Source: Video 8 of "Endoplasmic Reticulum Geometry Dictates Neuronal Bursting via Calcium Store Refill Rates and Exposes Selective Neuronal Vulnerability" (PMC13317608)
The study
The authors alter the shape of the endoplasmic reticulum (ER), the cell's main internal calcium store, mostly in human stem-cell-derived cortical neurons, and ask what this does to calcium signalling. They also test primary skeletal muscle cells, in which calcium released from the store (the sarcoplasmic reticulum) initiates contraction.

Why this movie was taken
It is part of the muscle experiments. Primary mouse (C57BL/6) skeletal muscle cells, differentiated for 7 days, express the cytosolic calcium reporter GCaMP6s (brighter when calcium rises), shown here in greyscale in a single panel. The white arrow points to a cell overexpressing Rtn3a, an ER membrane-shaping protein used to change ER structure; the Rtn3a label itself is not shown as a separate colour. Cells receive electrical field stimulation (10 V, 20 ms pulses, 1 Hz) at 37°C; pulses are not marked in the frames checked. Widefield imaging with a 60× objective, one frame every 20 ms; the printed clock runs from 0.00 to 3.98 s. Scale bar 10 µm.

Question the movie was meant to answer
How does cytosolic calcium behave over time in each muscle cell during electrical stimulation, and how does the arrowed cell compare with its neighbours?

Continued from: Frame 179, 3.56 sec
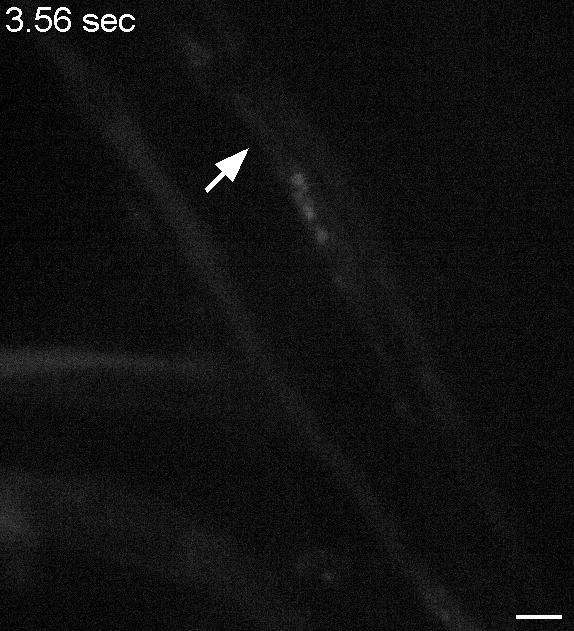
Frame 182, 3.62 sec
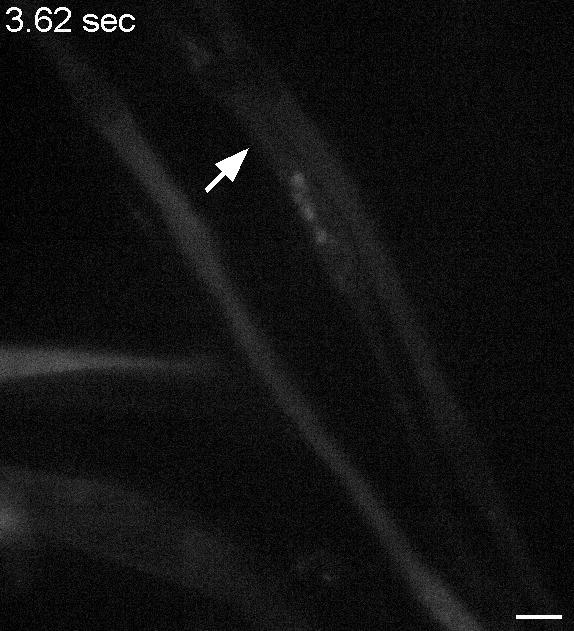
Every myotube starts a fifth calcium release after staying dim through 3.60 s. Within the next 20 ms frame, GCaMP6s brightens along the whole slender neighbour and the smooth band, and in the tapering and broad cells. The onset falls 0.88 s after the fourth, so the cells still follow a regular pulse, and RyR1 still finds releasable calcium in all of them.

The band triggers in the same frame as the neighbour but looks dimmer, as in the fourth cycle; reporter amount could explain this. Diffuse signal fills the width from strip to band near the arrow, while a darker line divides them beyond the granules. One branching Rtn3a myotube or two overlapping cells would both fit by shape alone. The granules do not brighten but shift by about 0.1 µm, the now familiar start of their sideways movement.

The tapering cell's wedge and the neighbour's shoulder return in this first bright frame. Contraction normally lags calcium, so for these outlines calcium signal revealing uneven cell thickness is at least as likely as movement. The granules are the better marker of a twitch, because their position can be read without the calcium signal.

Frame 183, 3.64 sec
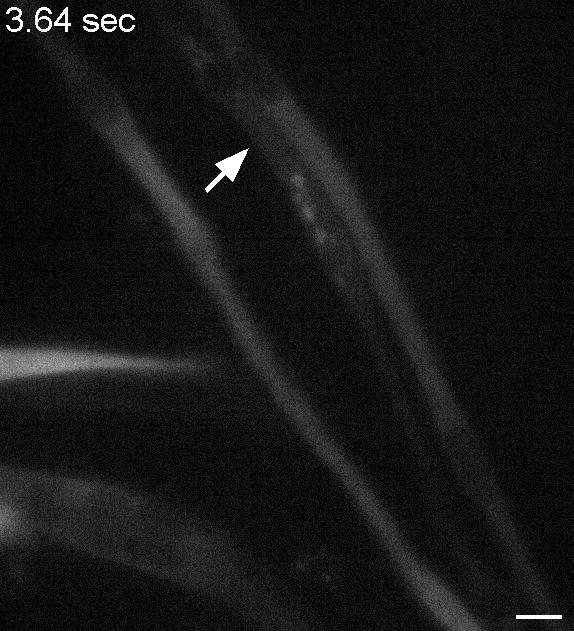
The fifth release enters its steep phase in every myotube, so four earlier rounds have left enough calcium in the SR for another strong release. Within 20 ms GCaMP6s brightens most in the tapering cell, and clearly along the slender neighbour, the smooth band and the broad cell. RyR1 channels probably opened by the previous frame, with slow reporter binding spreading the visible rise over several frames.

The band was dimmer than the neighbour at onset but now nearly matches it, repeating the fourth cycle. That argues against a marked failure of triggering or release there; any distinctive behaviour should come in early clearance.

The granule strip gains much less and stands apart from the band beside the granules, while near the arrow they still touch. Two adjacent cells therefore remain plausible, and if the strip alone carries Rtn3a, the weak response belongs to it. The granules do not brighten, but they are displaced about 0.2 µm away from the band for the fifth time, so a small contraction probably follows every release. The neighbour's shoulder sharpens with the signal, without clear shortening.

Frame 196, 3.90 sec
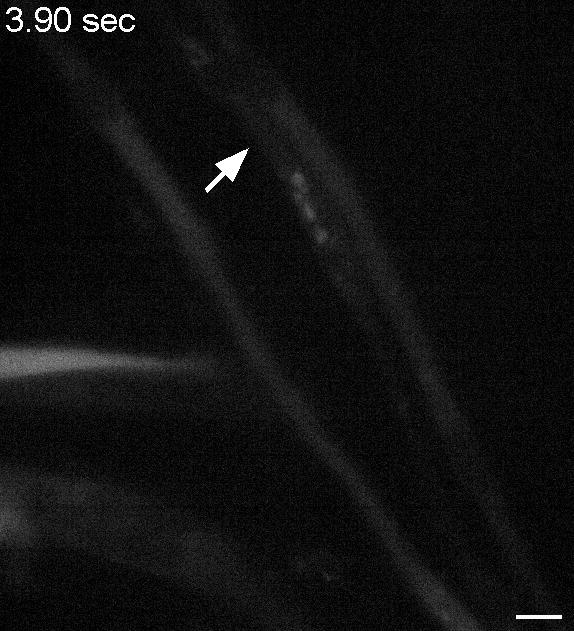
The myotubes reach the peak of their fifth calcium release and clear much of it. GCaMP6s is brightest near 3.68 s in the slender neighbour, which is already dimming by 3.72–3.76 s. The smooth band holds much of its signal until 3.76 s, then fades along its length, and the tapering cell declines more slowly still. RyR1 has probably closed by then, leaving SERCA to refill the SR. Above background, the band and the slender neighbour rise about as far as in the first release and the tapering cell only about 6% less, so the stores are not visibly running down.

The band's slightly prolonged peak recurs, but the tapering cell's longer one means ordinary cell differences could explain it. If the band is the Rtn3a cell, it shows no obvious loss of release, and any effect on timing is subtle; if the granule strip is, its response is weak, though on time.

The granules stay displaced by about 0.2 µm until roughly 3.74 s and are almost back by 3.80 s, while calcium signal is still high. That brief movement again supports a weak contraction. The neighbour's shoulder outlasts it and smooths with the fading signal, so it probably owes more to brightness.

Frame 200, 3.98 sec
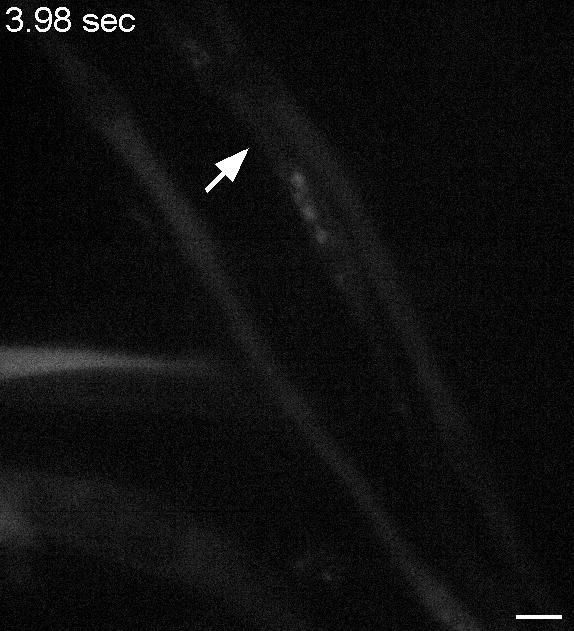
The myotubes are still clearing calcium from the fifth release when the recording ends, about 0.36 s after its onset. The tapering cell dims steadily and still has the most signal left. The slender neighbour and the smooth band change little to the eye, but each sheds over a third of the rise it still had at 3.90 s, so SERCA is still working. Four releases end in recovery on screen; the fifth is well advanced and following the same course.

Over the whole movie, every clearly responding myotube releases calcium together about every 0.87 s by the printed clock and returns close to rest, with no visible build-up and almost no loss of size. If the smooth band is the Rtn3a cell, it triggers on time and differs at most by a peak prolonged by about 20 ms, which the tapering cell exceeds. If the granule strip is, its release looks weak, only about a third of the band's rise or less, but prompt. This movie alone cannot decide, and a single arrowed cell cannot separate an Rtn3a effect from ordinary variation. The granules are back in their resting position after their fifth small shift.

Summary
Electrical pulses probably depolarise each myotube's surface membrane, making Cav1.1 open RyR1 so that calcium leaves the SR; SERCA then pumps it back. At 0.00 s the cells are already in the falling tail of an earlier release, at levels they reach about 0.4 s after later onsets. GCaMP6s then brightened together along the visible myotubes at about 0.14, 1.00, 1.86, 2.74 and 3.62 s. Each release peaked within roughly 0.1 s and then faded by half about 0.2 s after onset in most cells and 0.3 s in the tapering cell; the fifth was still clearing at 3.98 s. No travelling wave or visible calcium build-up appeared. The spacing is a constant 43–44 frames, so regular 1 Hz pulses and true frames of about 23 ms would explain the 0.86–0.88 s on the printed clock, though this is a guess.

Background outside the cells falls by about five-sixths during the movie, and the granules dim by about a third. After background subtraction the five releases stay almost the same size: the slender neighbour and the smooth band show no steady decline, and the tapering cell loses about 6%. The stores therefore show no visible depletion.

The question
The movie answers this partly. It clearly shows calcium rising and falling repeatedly in all responding cells, best seen at 0.14–0.38, 1.00–1.38 and 2.74–3.06 s. If the smooth band is the arrowed Rtn3a cell, it starts within about a frame of its neighbour, rises three- to fourfold above its resting signal, and holds its peak about 20 ms longer (1.12, 2.00, 2.86 and 3.76 s). The tapering cell holds its peak longer still, so this needs no Rtn3a effect. If the granule strip is that cell, its rise is much weaker, only about a third of the band's near the arrow and less farther along, but prompt: it starts ahead of the band in every cycle. The arrow tip touches the strip, which favours the second reading without proving it. In the same study's neurons, those expressing RTN3a hardly join their neighbours' calcium bursts, so a weak response would fit, whereas here release is clearly not abolished. Reporter amount and thickness are uncorrected, and one arrowed cell cannot establish an Rtn3a effect; normalised traces across many cells are needed.

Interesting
First, the granule strip gains little while the adjacent band responds strongly (2.76, 3.64 s). Its earlier rise and its separate course beyond the granules favour a distinct myotube over spilled light or a thin part of the same cell. The band's bright stretch, about 80 µm long, also ends abruptly at both ends with dimmer stretches that respond in step, so several myotubes may overlap or abut here. I am confident of the contrast and fairly confident of a separate strand; the Rtn3a label, a membrane dye and confocal imaging would settle it.

Second, the tapering cell gains most and fades more gradually than the slender neighbour (2.80–3.06 s). It may release more calcium, clear it more slowly or buffer it with more reporter. I am confident of the slower fall, not its cause; a faster, ratiometric indicator and SERCA staining would help.

Third, the granules shift about 0.2 µm sideways in every release, peaking within 40–80 ms of onset and nearly gone by 0.2 s, while GCaMP6s is still bright. This is probably a small twitch of that strand or an adjoining cell, and the calcium reporter outlasts it. I am confident of the movement, less so of which cell drives it. No myotube clearly shortens, and in other work electrically stimulated human myotubes raised calcium without contracting at all [PMC4545874]. A calcium-independent marker with and without a myosin inhibitor would test it.

